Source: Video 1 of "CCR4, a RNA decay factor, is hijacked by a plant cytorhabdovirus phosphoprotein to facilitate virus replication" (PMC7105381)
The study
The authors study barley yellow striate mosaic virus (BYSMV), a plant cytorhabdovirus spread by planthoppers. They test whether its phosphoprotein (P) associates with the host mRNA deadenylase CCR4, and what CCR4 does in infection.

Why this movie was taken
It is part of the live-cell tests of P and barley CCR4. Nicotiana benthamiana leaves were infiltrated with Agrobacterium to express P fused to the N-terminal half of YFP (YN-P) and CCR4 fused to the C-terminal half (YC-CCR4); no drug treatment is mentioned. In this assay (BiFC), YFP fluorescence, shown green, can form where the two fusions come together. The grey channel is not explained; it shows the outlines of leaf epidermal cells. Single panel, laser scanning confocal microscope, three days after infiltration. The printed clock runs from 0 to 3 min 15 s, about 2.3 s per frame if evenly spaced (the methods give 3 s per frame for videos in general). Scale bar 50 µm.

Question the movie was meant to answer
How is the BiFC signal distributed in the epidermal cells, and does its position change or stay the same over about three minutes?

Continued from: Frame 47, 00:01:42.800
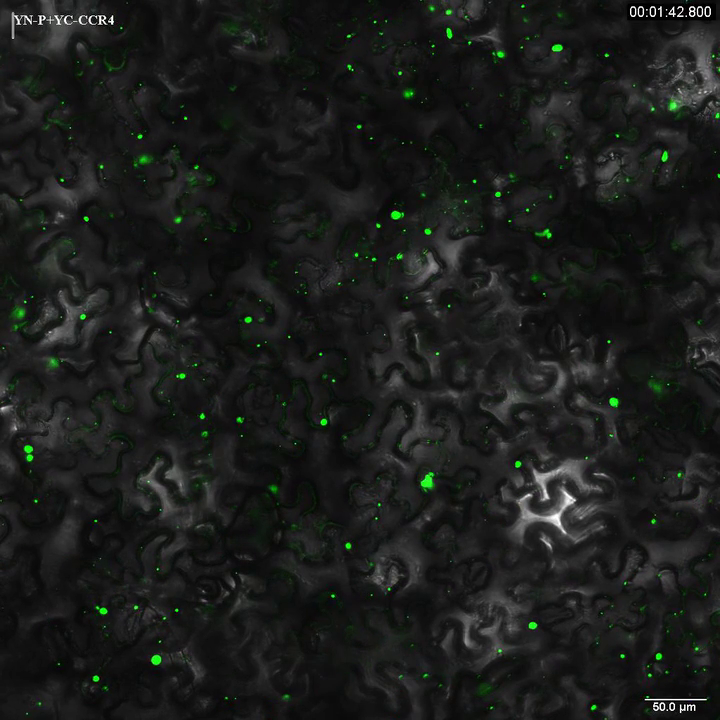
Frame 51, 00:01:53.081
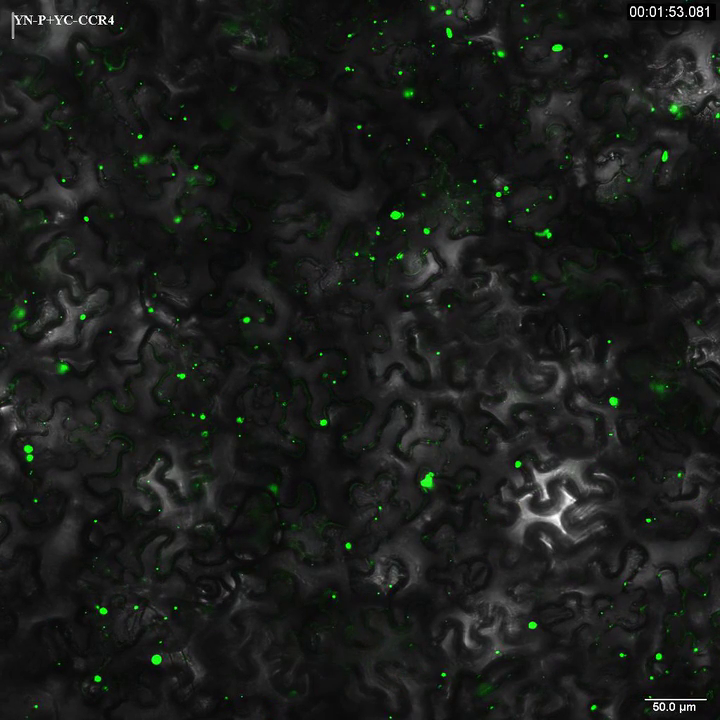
A large P–CCR4 body can be carried about as fast as the small granules: a blurred body of roughly 8–10 µm has moved about 8–9 µm, around 0.8 µm/s net. Long steps are still commoner among small granules, but attachment and local flow clearly matter as well as size. The body also sharpened and brightened as it moved, most simply by coming closer to the focal plane; a streaming strand is a likely carrier. I cannot exclude a moving nucleus.

Another large blurred body has moved about 4 µm and met a fainter blur that had been lying beside it, so the two now form one bridged shape about 14 µm long. This could be the start of coalescence, or two bodies overlapping at different depths.

Transport remains local. Beside an anchored large body a small granule has shifted about 6 µm, and isolated granules in other cells about 4–5 µm, while most large bodies stayed within 1–2 µm. One granule has brightened in place and others have appeared, explicable by focus or transport rather than assembly. The adjoining pair and lobed body persist.

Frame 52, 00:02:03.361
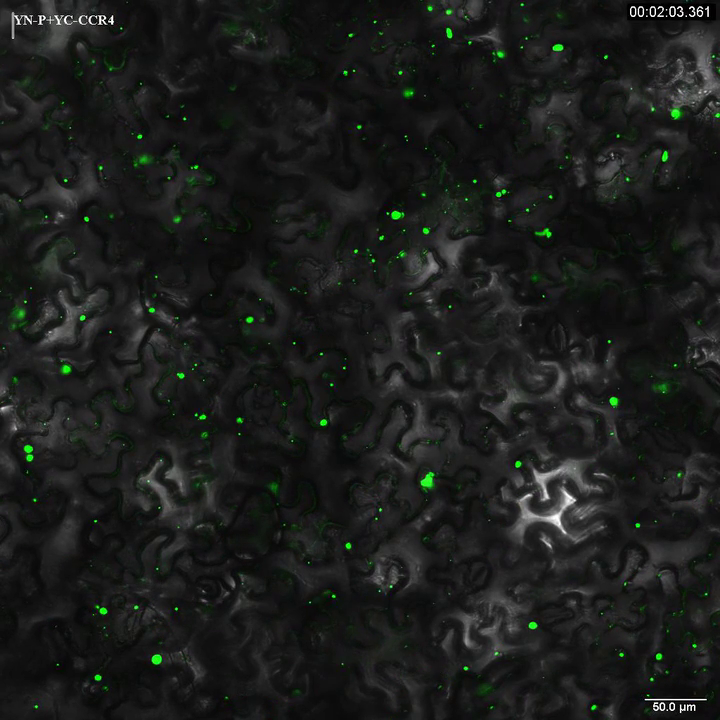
P–CCR4 bodies keep travelling locally, but the roughly 0.8 µm/s step of a large body was only a burst: large bodies have now moved no more than about 3 µm, or 0.3 µm/s net. A small granule in another cell has moved about 9–10 µm if it is the same one, close to 0.9 µm/s. Such stop-and-go travel suits intermittent attachment to myosin-driven transport, or passage in and out of streaming strands, better than a fixed speed for each body.

The large body that had met a fainter blur is now a single compact, round body about 9–10 µm across, shifted about 3 µm toward that blur, which is no longer separate. Their combined signal is nearly unchanged. This is the best candidate so far for two bodies coalescing within ten seconds, but one passing in front of the other while sharpening into focus would look the same.

Elsewhere, the smaller of two neighbouring bodies has swung 2–3 µm closer to its stationary partner, but both remain distinct. The longer-followed adjoining pair also persists, so contact does not always lead to merging, even after two minutes.

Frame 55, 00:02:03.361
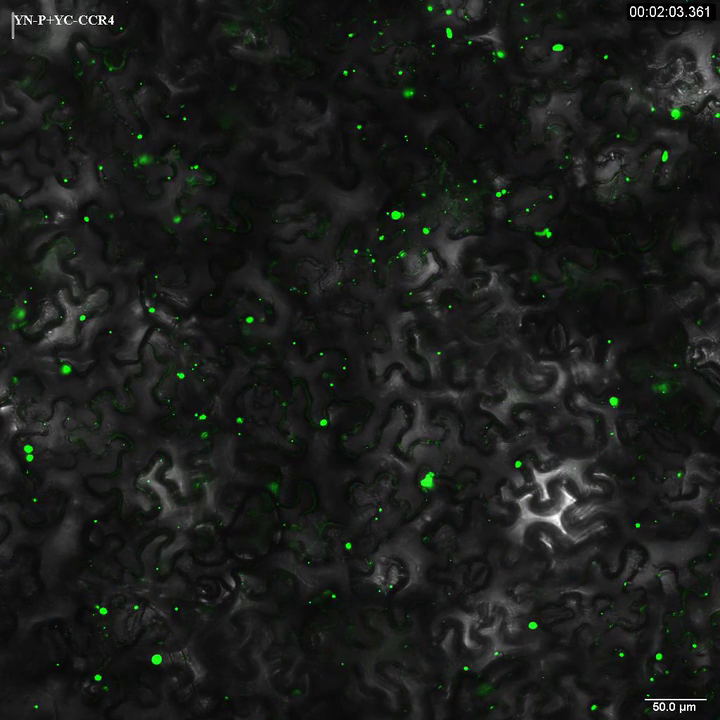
The P–CCR4 bodies show no biological change here, because the clock still reads 2 min 3.36 s and every body, including the small granules that had just been travelling, is exactly where it was. As with the earlier repeats, the same image is being held; streaming has not stopped and no mobile body has become tethered.

The hold therefore cannot show whether the bursts of nearly 1 µm/s have ended, since stop-and-go transport can be judged only from positions at different clock times. Nor does it extend the two-minute record of the adjoining pair and the lobed body staying unmerged. Two points wait for the next advance of the clock: whether the body that swung toward its stationary partner docks, merges or moves off, and whether the newly compact large body stays round, which would fit relaxation of soft material but would not rule out a change in focus.

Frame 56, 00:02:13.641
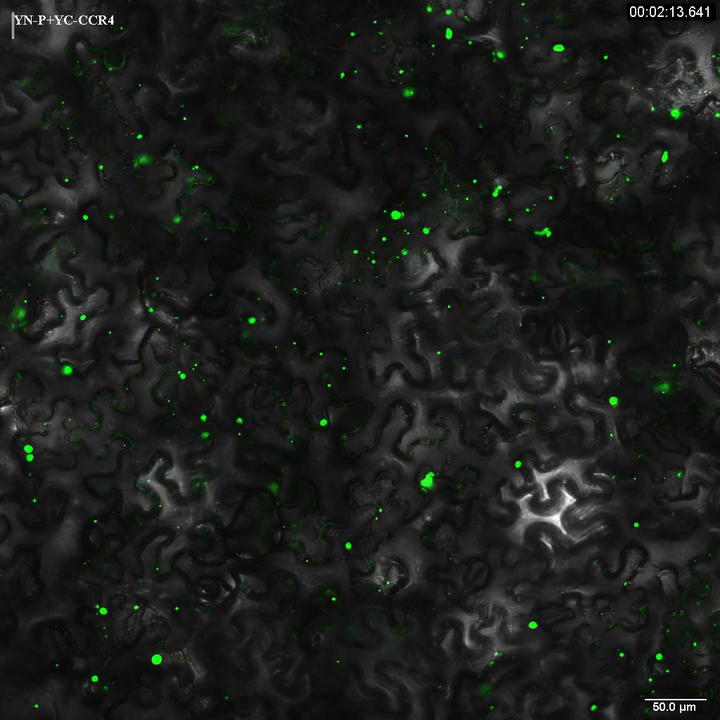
P–CCR4 bodies resume slow local travel with the clock running again, but no step clearly repeats the earlier bursts near 1 µm/s. The clearest movers, including small granules in separate cells, have shifted about 2–4 µm, or 0.2–0.4 µm/s net, while most large bodies hardly moved. That still fits intermittent coupling to streaming or myosin-driven transport.

The pair of small bodies that had been drawing together has moved about 3–4 µm in the same direction and turned, and the two are now joined by a bridge of signal into a dumbbell. They may be stuck to each other or to one carrier, or simply lie in the same stream. Two bright ends are still visible, so they touch, or overlap in depth, without having rounded into one.

Elsewhere, two bodies that each had a small companion now look single; merging, departure or a change in depth could explain either. Several bodies dimmed or vanished while neighbours stayed bright, more simply through focus or transport than disassembly. The long-followed pair and lobed body persist.

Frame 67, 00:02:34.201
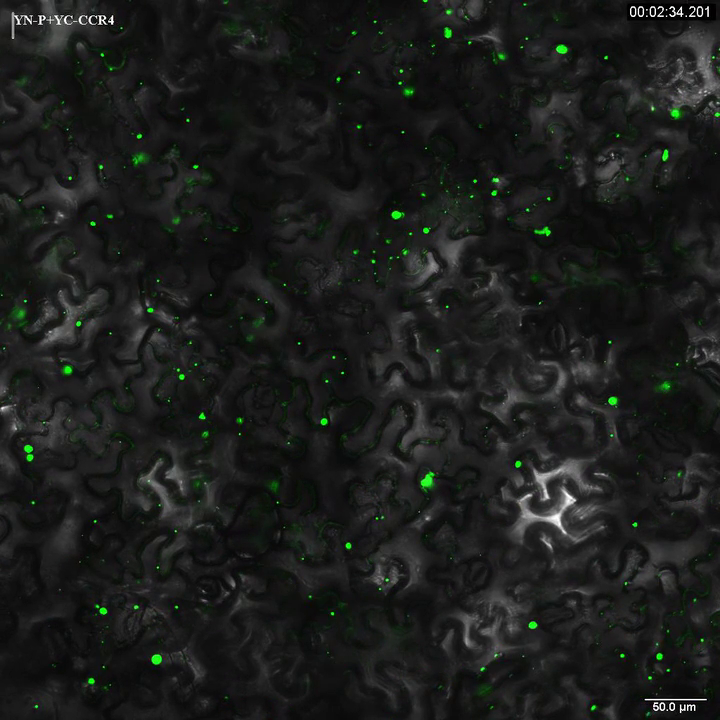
P–CCR4 bodies travel in a start-stop way rather than at a steady speed. One body of a few micrometres moved only about 1–2 µm in the first ten seconds of this interval, then about 6–7 µm in the next ten (about 0.6 µm/s net), while a neighbour barely shifted. That supports intermittent coupling to myosin-driven transport or to streaming; a small change in local flow could do the same.

In another cell, a bright body of about 5 µm dimmed in two steps, shifting about 4 µm and spreading into a blur. Leaving the focal plane explains this better than dissolution, since a faint blur beside it was already out of focus. Elsewhere a dim granule brightened almost in place, probably by the reverse movement.

The two small bodies that had joined into a dumbbell came apart within ten seconds and now lie roughly 11 µm apart, so even apparent contact need not end in fusion. The long-followed adjoining pair and lobed body persist beyond two and a half minutes.

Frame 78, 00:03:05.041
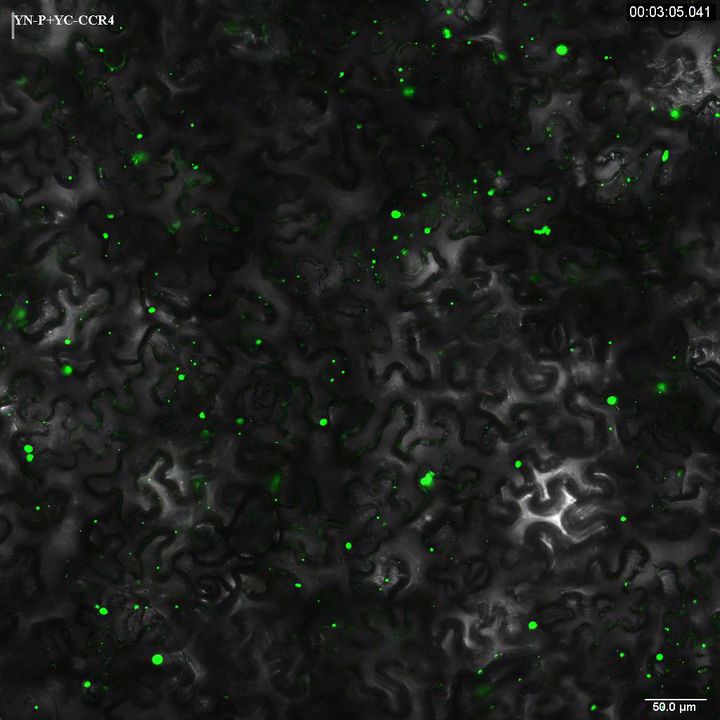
Some P–CCR4 bodies travel in a run while their neighbours stay anchored. One body of a few micrometres covered about 3 µm, then 11 µm (roughly 1.1 µm/s net), then 3–4 µm in successive ten-second steps. It closed on a large body that hardly moved, but they remain well apart. Another body in a different cell made two longer steps of about 6 and 7–8 µm, then slowed to 1–2 µm. These runs and slowdowns again fit intermittent coupling to streaming or myosin-driven transport, with attachment and local flow setting each body's speed.

In the cell where a body had faded to a blur, a neighbouring faint blur sharpened into a bright body within ten seconds, almost in place. The faded body itself did not return: its own blur lingered for another ten seconds and was then lost. The neighbour shows that bodies there do change depth, which makes sinking the likelier fate of the faded one, but its dissolution is not excluded.

A small triangular body became more compact and round; granules joining, soft material relaxing or a turn could all do this. The adjoining pair remains two after three minutes, so fusion is still not demonstrated.

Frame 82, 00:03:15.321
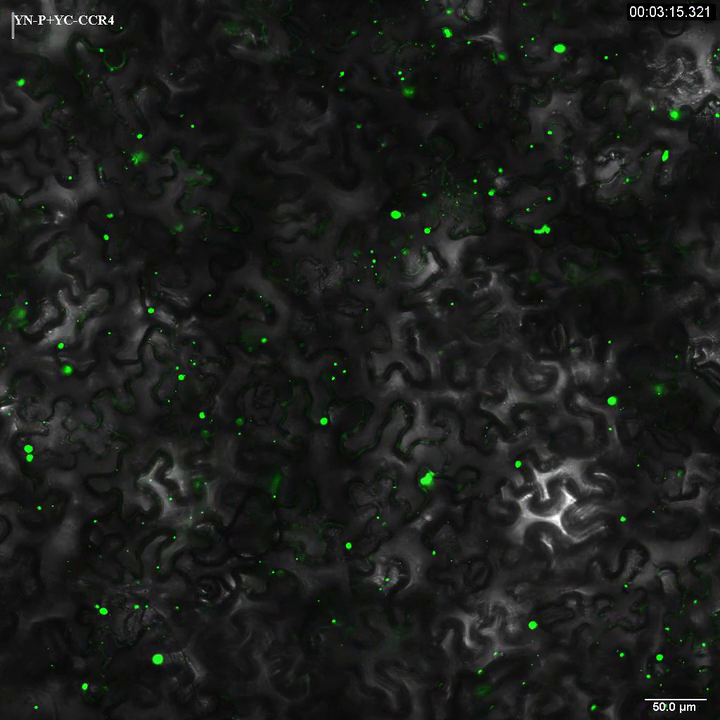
P–CCR4 bodies end the movie much as they began: most are anchored and a few are carried locally. One body of a few micrometres moved about 6 µm (0.6 µm/s net), leaving it still about 20 µm from the large body it had been nearing, which hardly shifted. Another in a separate cell moved about 5 µm. Transport has therefore not run down after more than three minutes, still fitting streaming or myosin-driven movement of unevenly tethered bodies.

A body of about 8 µm shifted roughly 2 µm and changed from round to oval. Flow could stretch a soft body this way, but a flattened one turning would look the same. A faint blur elsewhere became a sharp, bright body in place, and another body disappeared, most simply by focus or transport.

The adjoining pair remains two and the lobed body persists. Overall, the complexes stay packaged in discrete bodies, although about a third fewer are visible than at the start, mostly small ones. Fusion is never demonstrated. Whether these bodies are P-bodies, viral inclusions or, for some large ones, nuclei needs markers.

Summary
Pavement cells expressing both fusions collect the P–CCR4 BiFC signal into discrete bodies, from specks of 1–2 µm to bodies of 5–10 µm, with faint signal along some cell margins. This pattern is present at 0 s and persists to 3 min 15 s, while the walls stay still. In each ten-second step, roughly 80–90% of tracked bodies move less than 1.5 µm; a minority travel in starts and stops, commonly at 0.2–0.7 µm/s net, with bursts of about 0.8–1.1 µm/s around 1:53–2:03 and between 2:34 and 3:05. Actin-dependent streaming or transport is the likely cause: in the study's companion movies, bodies of the same fusions almost stop under latrunculin B (about 0.01 against 0.2 µm/s in solvent). Myosin is not tested in these movies.

One body became lobed by 0:21 while its signal rose about 40%, and a neighbouring granule became a lasting lobe at 1:22. An adjoining pair stayed two throughout. Two bodies formed one compact body between 1:53 and 2:03, perhaps by coalescing, but another pair touched at 2:13 and had parted by 2:24. Fusion was never demonstrated. Without markers, the bodies could be RNA granules, inclusions or, for some large ones, nuclei.

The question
The BiFC signal is punctate across many epidermal cells, with faint signal along some cell margins. Its overall distribution stays the same, but individual bodies do not all stay put: most large ones remain close to their starting places and a minority move. The movie answers this clearly for the pattern in one optical plane, as 0:00 and 3:15 show. It answers only partly for individual tracks: new images come only every ten seconds, small granules cannot always be matched, and depth is not followed. The pair unchanged from 0:00 to 3:15 shows stability; the large body displaced between 1:42 and 2:03 shows movement. The movie alone does not prove specific binding, because YFP halves can also join without it (PMC4100113), so BiFC controls are needed.

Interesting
1. Touching bodies usually do not visibly merge, though GFP-tagged BYSMV P granules alone are reported to be liquid-like and to fuse (PMC8887900). CCR4 or the irreversible YFP link might stiffen these bodies, or they may only overlap in depth. Persistence of the pair is certain; material state is not. Z-stacks and FRAP, with singly tagged proteins for comparison, would test this.

2. Size matters but does not decide mobility. Steps over 3 µm are about three times commoner among small granules, yet a blurred body of about 8–10 µm moved 8–9 µm in ten seconds. Attachment to carriers may set speed. I am confident of the movement, less so of the cause or identity. Nuclear and P-body markers and inhibitory myosin tails could separate these.

3. About a third fewer bodies are visible at 3:15 than at 0:00, in upper and lower cells alike, and mostly small ones are lost. Even bleaching is not enough: most large bodies that could be followed keep their brightness, one 12 µm body fades to half and partly recovers, and a faint blur grows into a bright body about 15 µm long. Changing depth is most likely, but coalescence or loss is possible. My confidence is moderate. Time-lapse z-stacks measuring total fluorescence, with lower-exposure controls, would decide.

